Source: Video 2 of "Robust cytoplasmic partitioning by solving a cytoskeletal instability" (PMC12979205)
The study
The authors use frog egg extract, zebrafish and Drosophila embryos, theory and simulations to study how microtubules organise the cytoplasm of early embryos, and how this relates to the cell cycle.

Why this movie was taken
It is part of the basic description of the extract, without a cell-cycle drug. Undiluted cytoplasm is obtained by crushing Xenopus laevis eggs in a centrifuge, so there are no whole cells. It is a cycling extract (not arrested in interphase), with cytochalasin B against actin polymerisation and demembranated sperm added to induce nuclei. Extracts were imaged under oil on a spinning disk confocal. Left panel: microtubules (fluorescent tubulin, green). Right panel, same field: lipid organelles (a rhodamine lipid dye, magenta) and GFP-NLS, which reports nuclei (labelled in cyan, but it can look blue). The printed clock runs from 0 to 458.85 min. Scale bar 250 µm.

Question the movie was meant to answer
How are microtubules, nuclei and lipid organelles arranged in cycling extract, and does this change over time?

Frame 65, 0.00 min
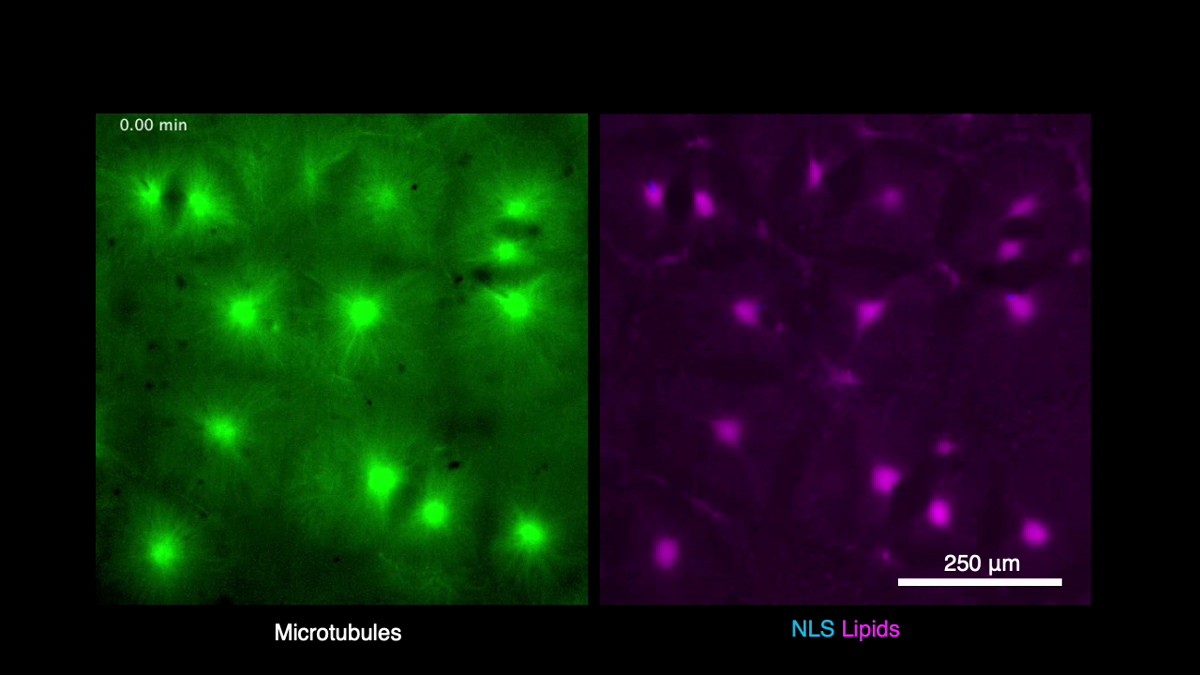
This is egg cytoplasm without cells: no plasma membranes divide it, yet it keeps the machinery for organising space and for running the cell cycle. The added sperm supply DNA, around which nuclei can assemble, and centrioles, which become centrosomes that nucleate microtubules. In such extracts, Cdk1 activity rises and falls: in interphase, asters grow large and nuclei import NLS cargo; in mitosis, microtubules shorten and nuclear envelopes break down. Dynein is known to carry membrane organelles toward aster centres, and more of them get there when actin is fragmented (PMC7759381). With actin polymerisation blocked, the movie asks how far microtubules alone can partition cytoplasm, and whether that pattern survives repeated cycles.

The extract has already organised itself. Over a dozen asters radiate long microtubules, many about 150–200 µm apart, and lipid organelles are packed at nearly every aster centre, as expected from minus-end-directed transport. Microtubule-poor zones separate some neighbours, and thin lipid strands run between territories, so compartments exist without membranes around them. Several asters sit as close pairs, perhaps sisters from a recent division, though independent neighbours would look similar. The extended asters indicate interphase. GFP-NLS marks only a few tiny spots beside lipid clusters, so most nuclei have little imported cargo, but one frame cannot say how far interphase has run.

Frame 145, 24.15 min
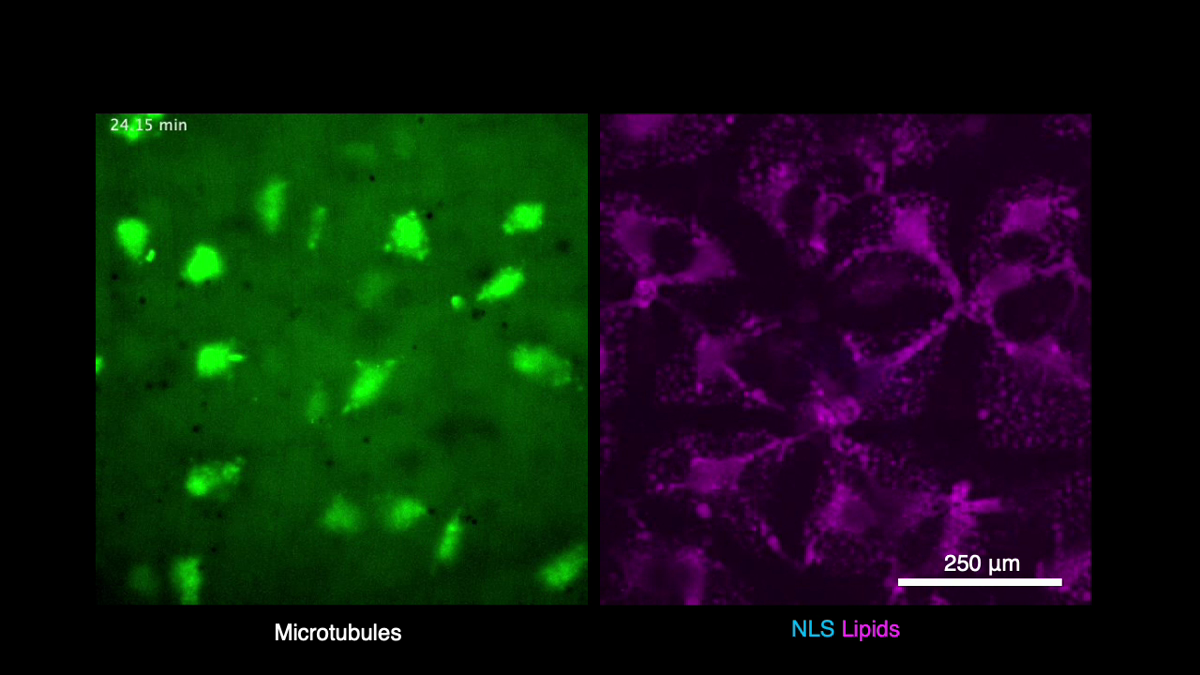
The extract has probably entered mitosis. The asters dim gradually over about 16 minutes but keep their long microtubules; by 20.70 min these are gone across the whole field, leaving compact, often elongated bodies that brighten by 24.15 min. Rising Cdk1 activity is known to raise catastrophe and shorten microtubules, and near-synchronous loss fits that. Some bodies are probably spindles assembling around sperm chromatin, but DNA is not labelled and clear poles are rarely visible.

Lipid organelles respond too. The packed clusters first become star-shaped, then loosen into puncta around each centre, as expected if dynein has lost its long tracks or its membrane attachment, which mitosis can reduce. Yet strands still meet at junctions and lipid-poor gaps remain, so the organelles keep part of the territorial pattern after the asters collapse. GFP-NLS foci are no longer evident, consistent with envelope breakdown, though they were too sparse to prove it.

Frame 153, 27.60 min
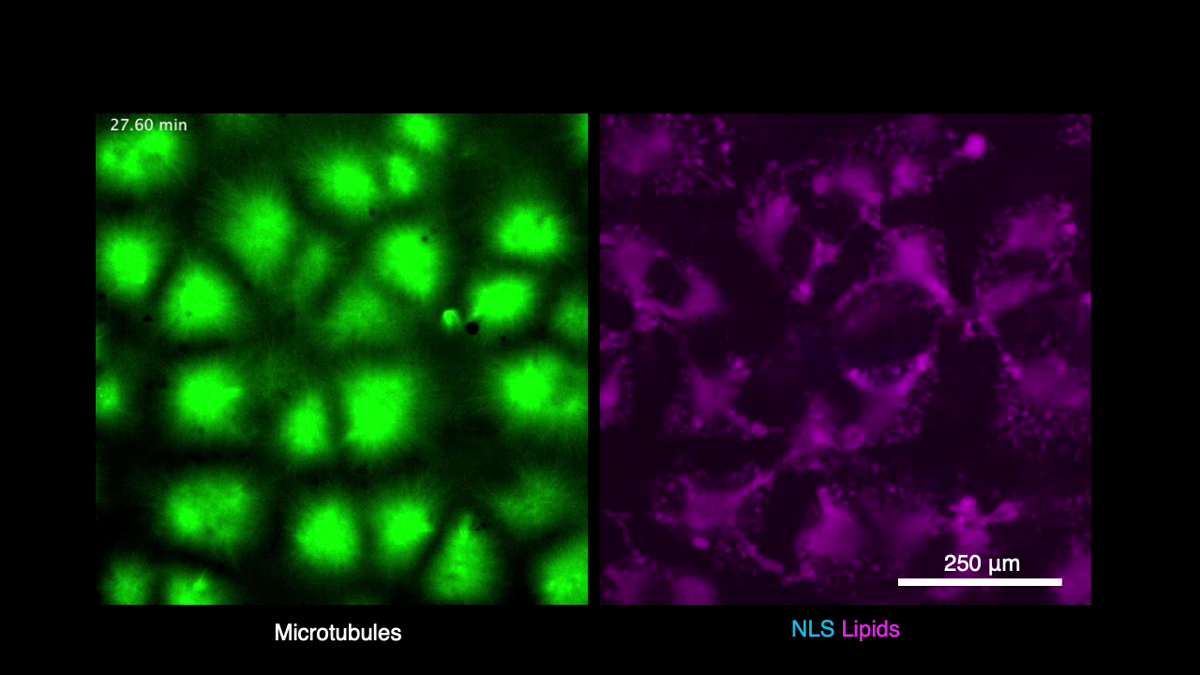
The extract is probably leaving mitosis. Falling Cdk1 activity is known to let microtubules survive longer and asters regrow, and within about 3.5 minutes nearly every compact body thickens, then sends out a fringe of fine radial microtubules. Typical bodies nearly double in radius, from about 25 to 45 µm, so their edges advance about 6–8 µm/min, though saturated centres make this rough. The near-synchronous regrowth fits a shared cell-cycle signal.

The cytoplasm between asters darkens, most strongly in the last minute or so, probably because soluble tubulin is being built into polymer. Neighbours now face each other across narrow microtubule-poor gaps, so the compartments are returning near the old centres. I see no general splitting into daughter asters, but saturation could hide paired centrosomes.

Lipid organelles change less: some outlying puncta draw in and the strands at junctions loosen, perhaps as dynein regains tracks, yet many puncta remain dispersed. GFP-NLS shows no clear nuclei, so import has not visibly resumed.

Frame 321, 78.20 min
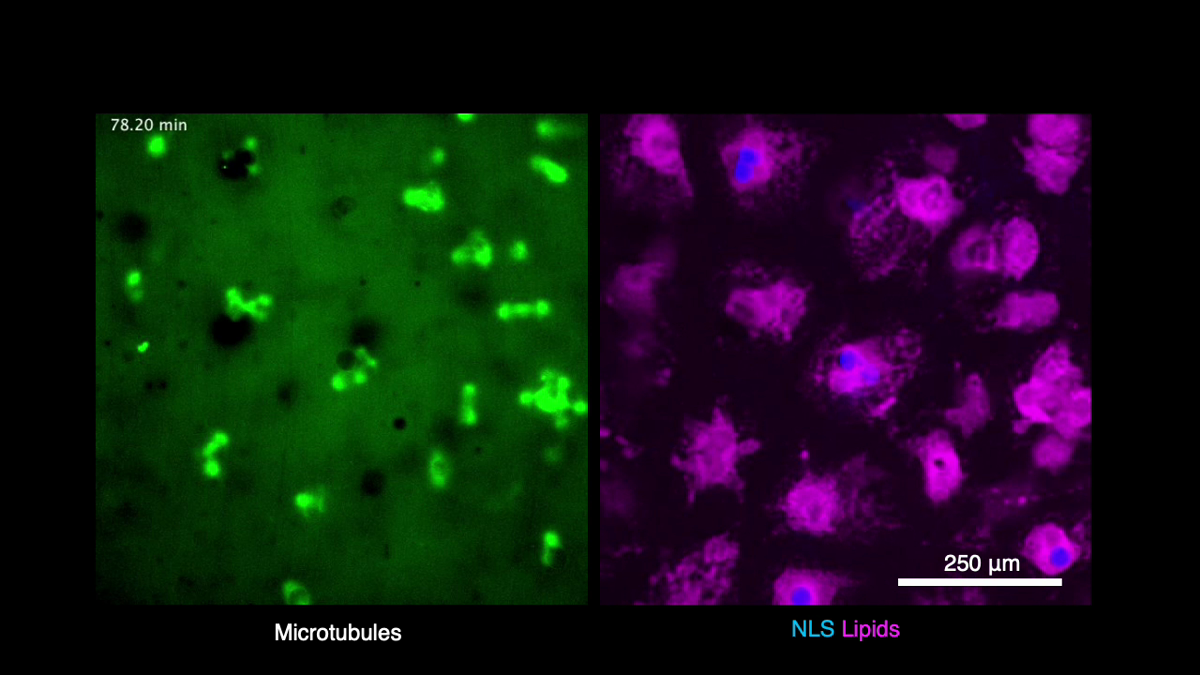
The extract completes an interphase and enters its second visible mitosis. Asters expand until their microtubules meet, narrowing the gaps by 35.65 min and largely erasing them by 43.70 min. Lipid organelles meanwhile pack into separate star-shaped clusters, probably pulled inward by dynein along the regrown tracks, so the organelle pattern outlasts clear gaps between asters.

Nuclei become obvious by 52.90 min as GFP-NLS accumulates beside aster centres, showing import through intact envelopes. Some match small tubulin-excluding holes next to bright, often paired foci, probably duplicated centrosomes.

Between 69.00 and 78.20 min the long microtubules vanish and compact bodies appear. Many are dumbbells 50–70 µm long, probably bipolar spindles; others have several foci, perhaps multipolar or clustered spindles. Lipid stars become rounder masses with loose puncta. Four still contain GFP-NLS, so envelope breakdown looks incomplete or staggered. The bodies do not map onto earlier centres, so material may have moved, and I cannot follow individual nuclei. Roughly 50–55 min separates the two collapses, consistent with a Cdk1 cycle.

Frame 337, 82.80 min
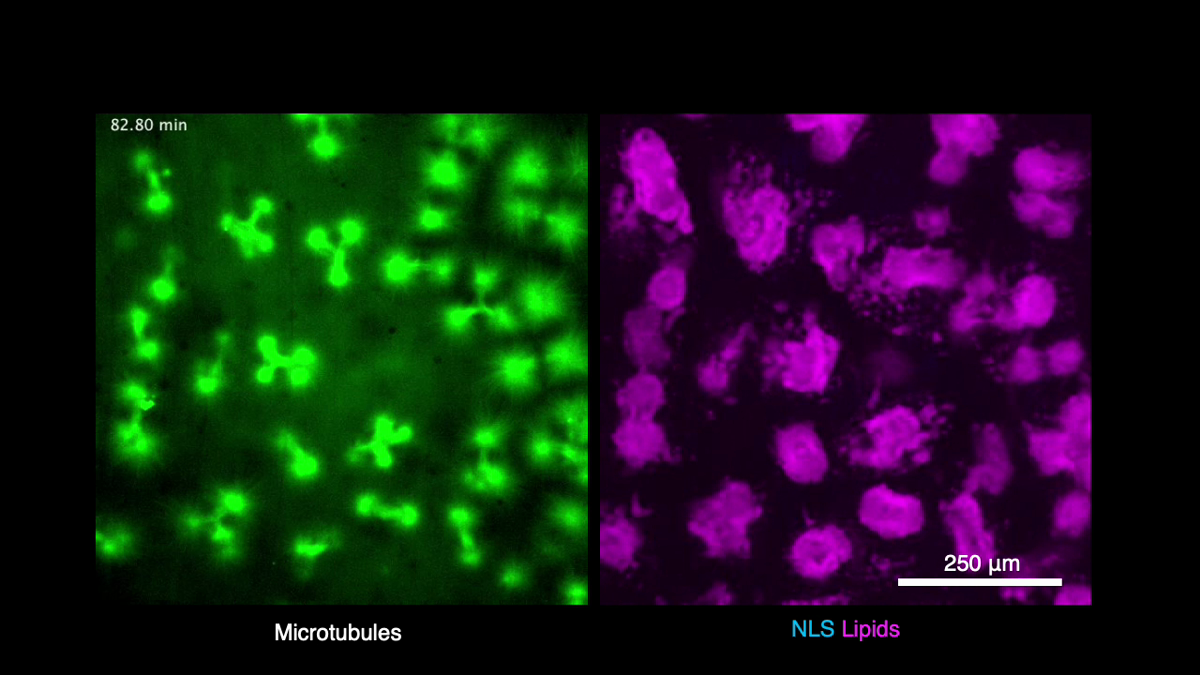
The extract completes its second mitosis and begins to leave it, out of step across the field. The last four GFP-NLS nuclei release their cargo: by 79.35 min two have lost their signal and the others blur, and by about 80.5 min almost none is left. The tubulin-excluding holes vanish too, as expected when envelopes open.

Foci joined by microtubule bars now form clear bipolar, three-pole and four-pole figures, probably spindles; the extra poles may come from neighbouring nuclei sharing centrosomes. From 81.65 min the bodies along one flank grow radial fringes, and by 82.80 min dark gaps separate them, while interior spindles remain compact. Such a delay suggests a travelling wave of falling Cdk1 activity, known in other extracts, though local timing differences could also produce it.

One dumbbell on the leading flank becomes two asters about 70 µm apart, and its lipid mass becomes two-lobed, so one compartment appears to be becoming two. Elsewhere lipids change little. The cytoplasm also drifts roughly 75–100 µm, supporting my earlier suspicion that material moved.

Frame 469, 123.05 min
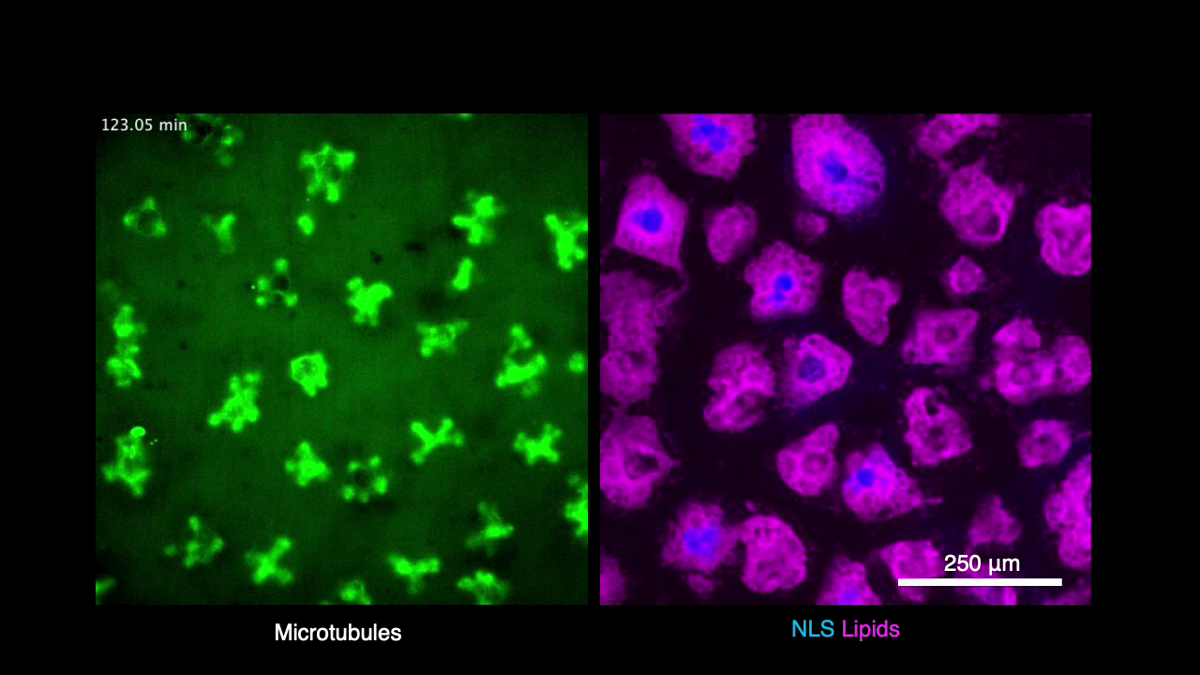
The extract runs a third interphase and enters another mitosis, but many compartment divisions reverse. By 89.70 min asters fill the field, many as close pairs, and clefts split the lipid masses. GFP-NLS then appears in or beside several clefts; by 96.60–103.50 min the lobes merge around one or two nuclei, and fewer, broader asters remain. The pair I described as becoming two thus rejoins, leaving two nuclei in one lipid mass. Sister asters were probably too weakly separated, letting dynein, perhaps on a shared envelope, draw their centres together.

Nuclei enlarge as import continues to 116.15 min. By 123.05 min long microtubules are gone and multipolar bodies appear, some ringing tubulin-excluding holes, as expected if merged compartments pool centrosomes. Only some nuclei retain GFP-NLS, so envelope breakdown is staggered; lipids become porous networks. The bodies outnumber the asters before them, so material probably moved into view, preventing one-to-one tracking. Collapses are now roughly 45 min apart.

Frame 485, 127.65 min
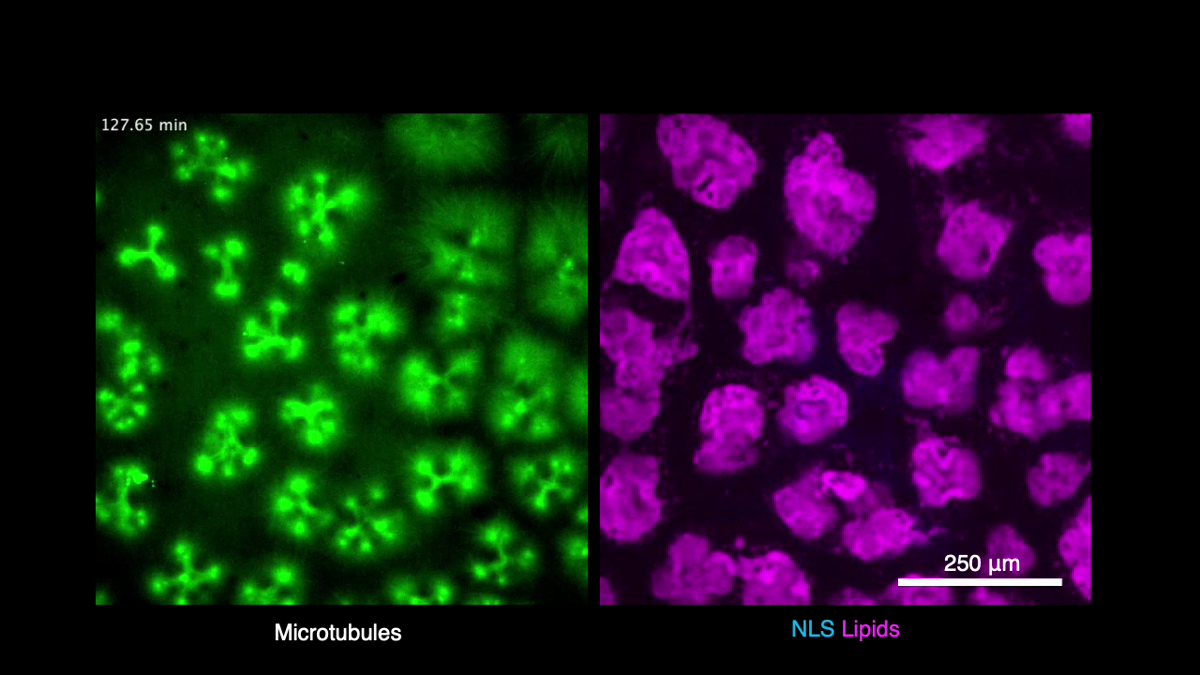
The extract finishes breaking down its nuclear envelopes, then leaves its third visible mitosis as a wave. By 124.20 min nearly every remaining nucleus has released its GFP-NLS, which briefly lingers as a haze over and around the lipid masses. The microtubule rings fill in as tubulin-excluding holes close, forming multipolar spindle-like figures, as expected if microtubules now reach the chromatin.

Radial microtubules return first along one flank at 125.35 min, then around successively more distant bodies. By 127.65 min the leading asters span about 150 µm with dark gaps between them, while the farthest figures remain compact. Nuclei on that flank had also lost GFP-NLS first, so entry and exit run in the same order. The front covers roughly 200 µm/min. Self-propagating exit fronts in other cycling frog extracts move at only about 30–40 µm/min (PMC7755385), so a gradient in Cdk1 timing across the field probably makes most of this wave.

Most figures carry several foci still joined by bars, so each compartment probably has several competing centres. Lipid masses become lobed but do not generally split, lagging behind the microtubules.

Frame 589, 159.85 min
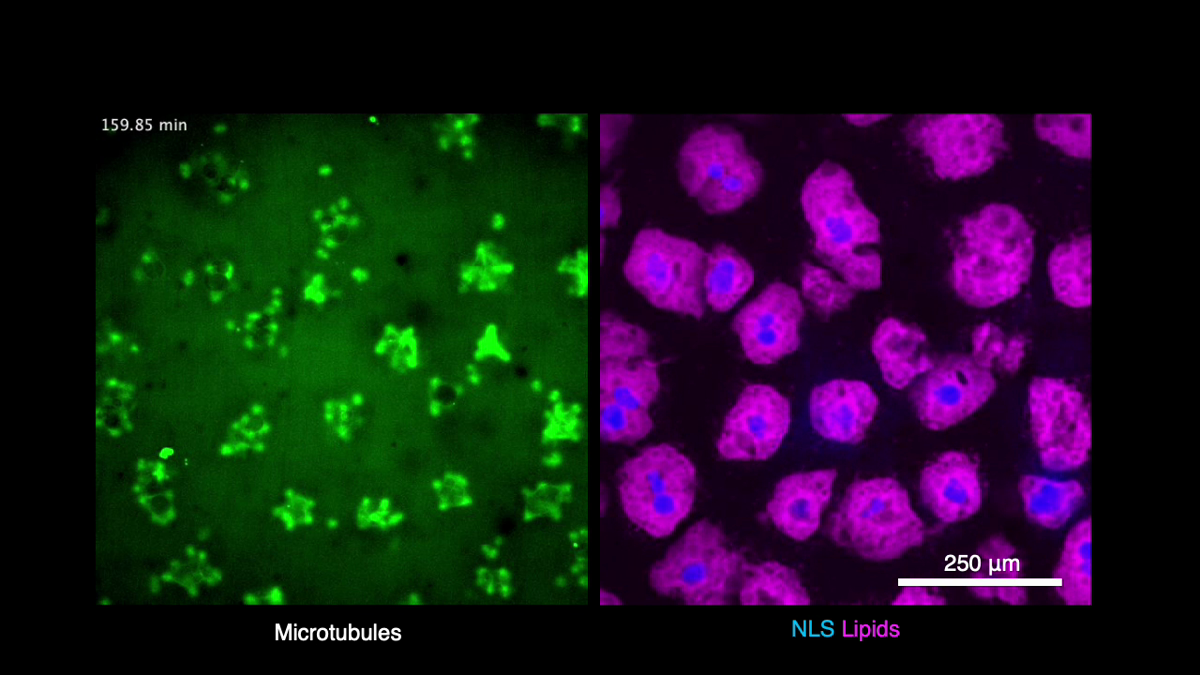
The extract completes a fourth visible interphase and enters mitosis again, still without general compartment division. By 133.40 min the regrown asters tile the field. Narrow microtubule-poor borders surround groups of several foci, with no comparable borders within groups, so neighbouring centres share a compartment. Those borders fade by about 143.75 min, yet the lipid masses stay separate, probably held at the centres by dynein.

Lipid masses repeat their failed split. Clefts at 133.40 min gain GFP-NLS nuclei, then mostly close by 148.35 min, often around two touching nuclei. This supports nuclei helping to bind the centres together, though weak separation of asters could suffice.

Between 154.10 and 159.85 min long microtubules disappear, leaving multipolar bodies and rings of foci around nuclei. Lipids become porous and broader, perhaps partly through vertical movement. Several masses on the earlier-leading flank have already lost GFP-NLS while most others keep it, suggesting the timing gradient persists. Collapses are now roughly 37 min apart, so cycles appear to be shortening.

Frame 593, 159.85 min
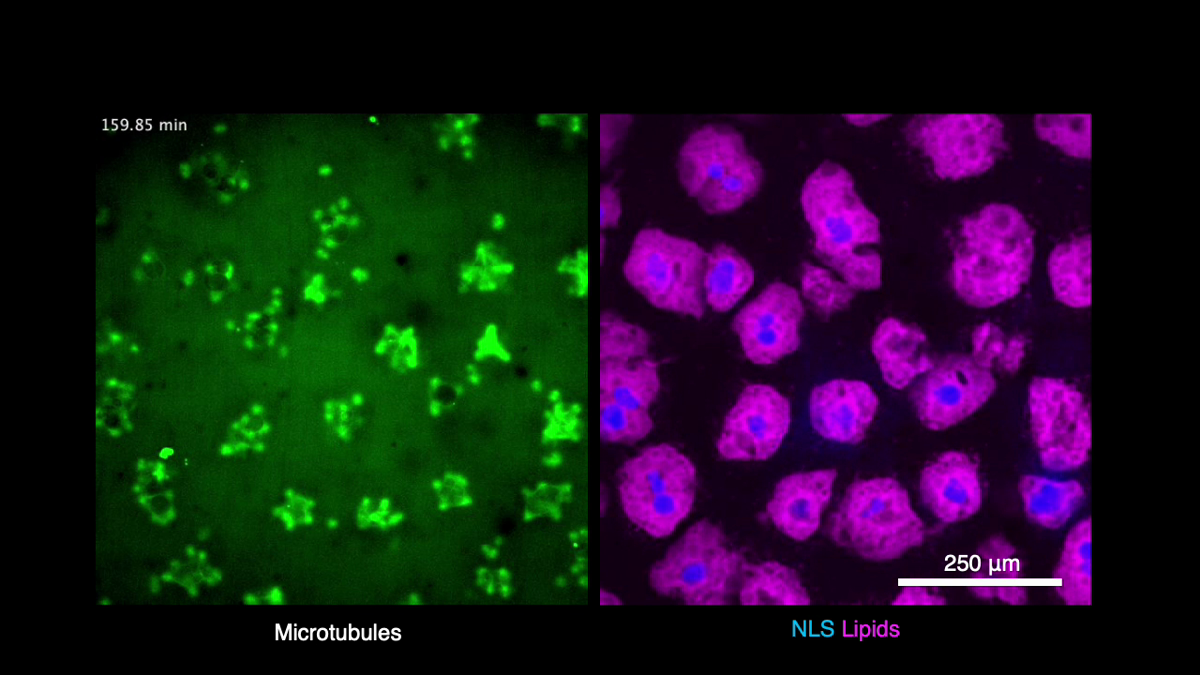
The extract shows no change here: the clock still reads 159.85 min and both panels match the previous frame, so no biological time has passed and this pair says nothing about rates or a pause in the cycle.

The held moment does show how microtubule assembly relates to the nuclear envelope. Compartments that have lost GFP-NLS, including the sharp three-pole figure and its close multipolar neighbours, generally contain dense, filled-in bodies with thick bars between foci. Compartments that keep GFP-NLS more often have separate foci around a tubulin-excluding hole, or star-shaped rings with only fine filaments inside. This supports my earlier reading that microtubules fill the centre once the envelope opens, probably because tubulin and assembly factors then reach the chromatin. The staggered states therefore look like successive steps of one mitotic entry, although a single moment cannot prove their order.

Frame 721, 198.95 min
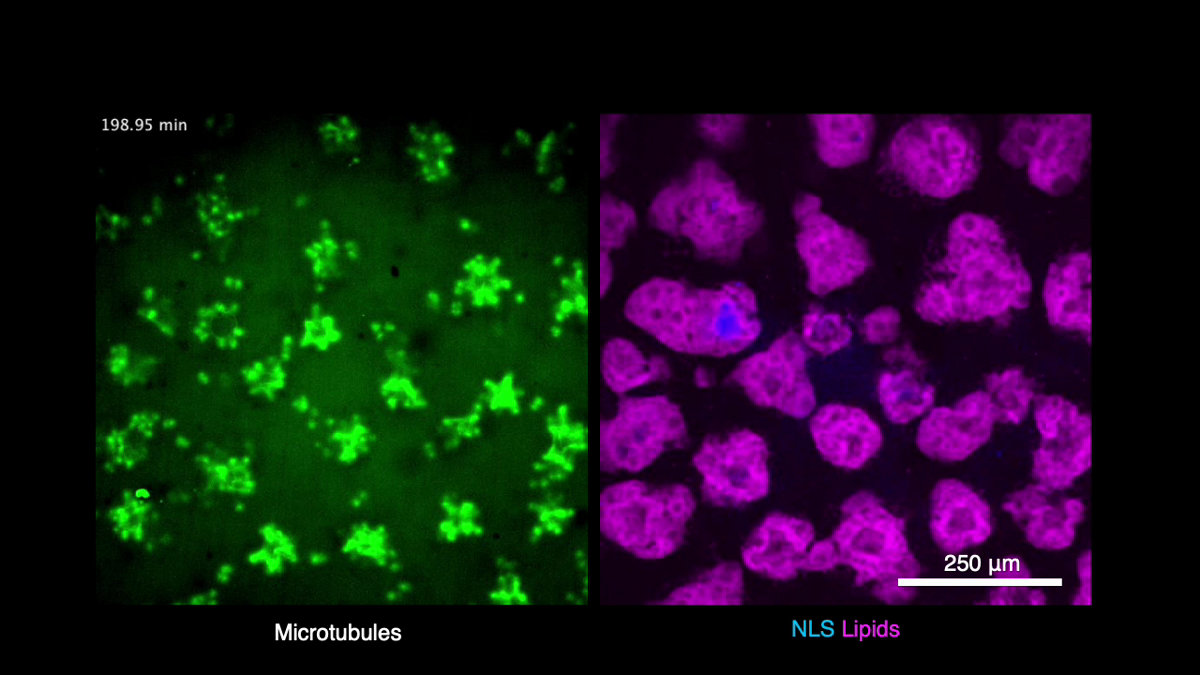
The extract completes a fifth visible interphase and enters mitosis again, still adding centres without generally dividing its compartments. At 166.75 min asters on the earlier-leading flank are already broad, while most others remain compact around several foci, so the timing gradient persists. By 173.65 min microtubules fill the field and lipid masses are cleft, with GFP-NLS beginning to appear in several clefts.

Most clefts close, but some last until about 193 min, so nuclear assembly does not always promptly rejoin the lobes. One neighbouring pair of lipid masses instead fuses into a single elongated compartment. The nuclei end interphase about as large as last cycle, with slightly more of them in view, so sharing import components has not visibly limited their size.

Long microtubules fade first on the leading flank by 193.20 min. By 198.95 min crowded multipolar bodies have formed, lipids are porous and all but one obvious nucleus have lost GFP-NLS. Many foci per body suggest continued centrosome duplication without partition. Collapses remain roughly 37–39 min apart, so shortening has probably stalled.

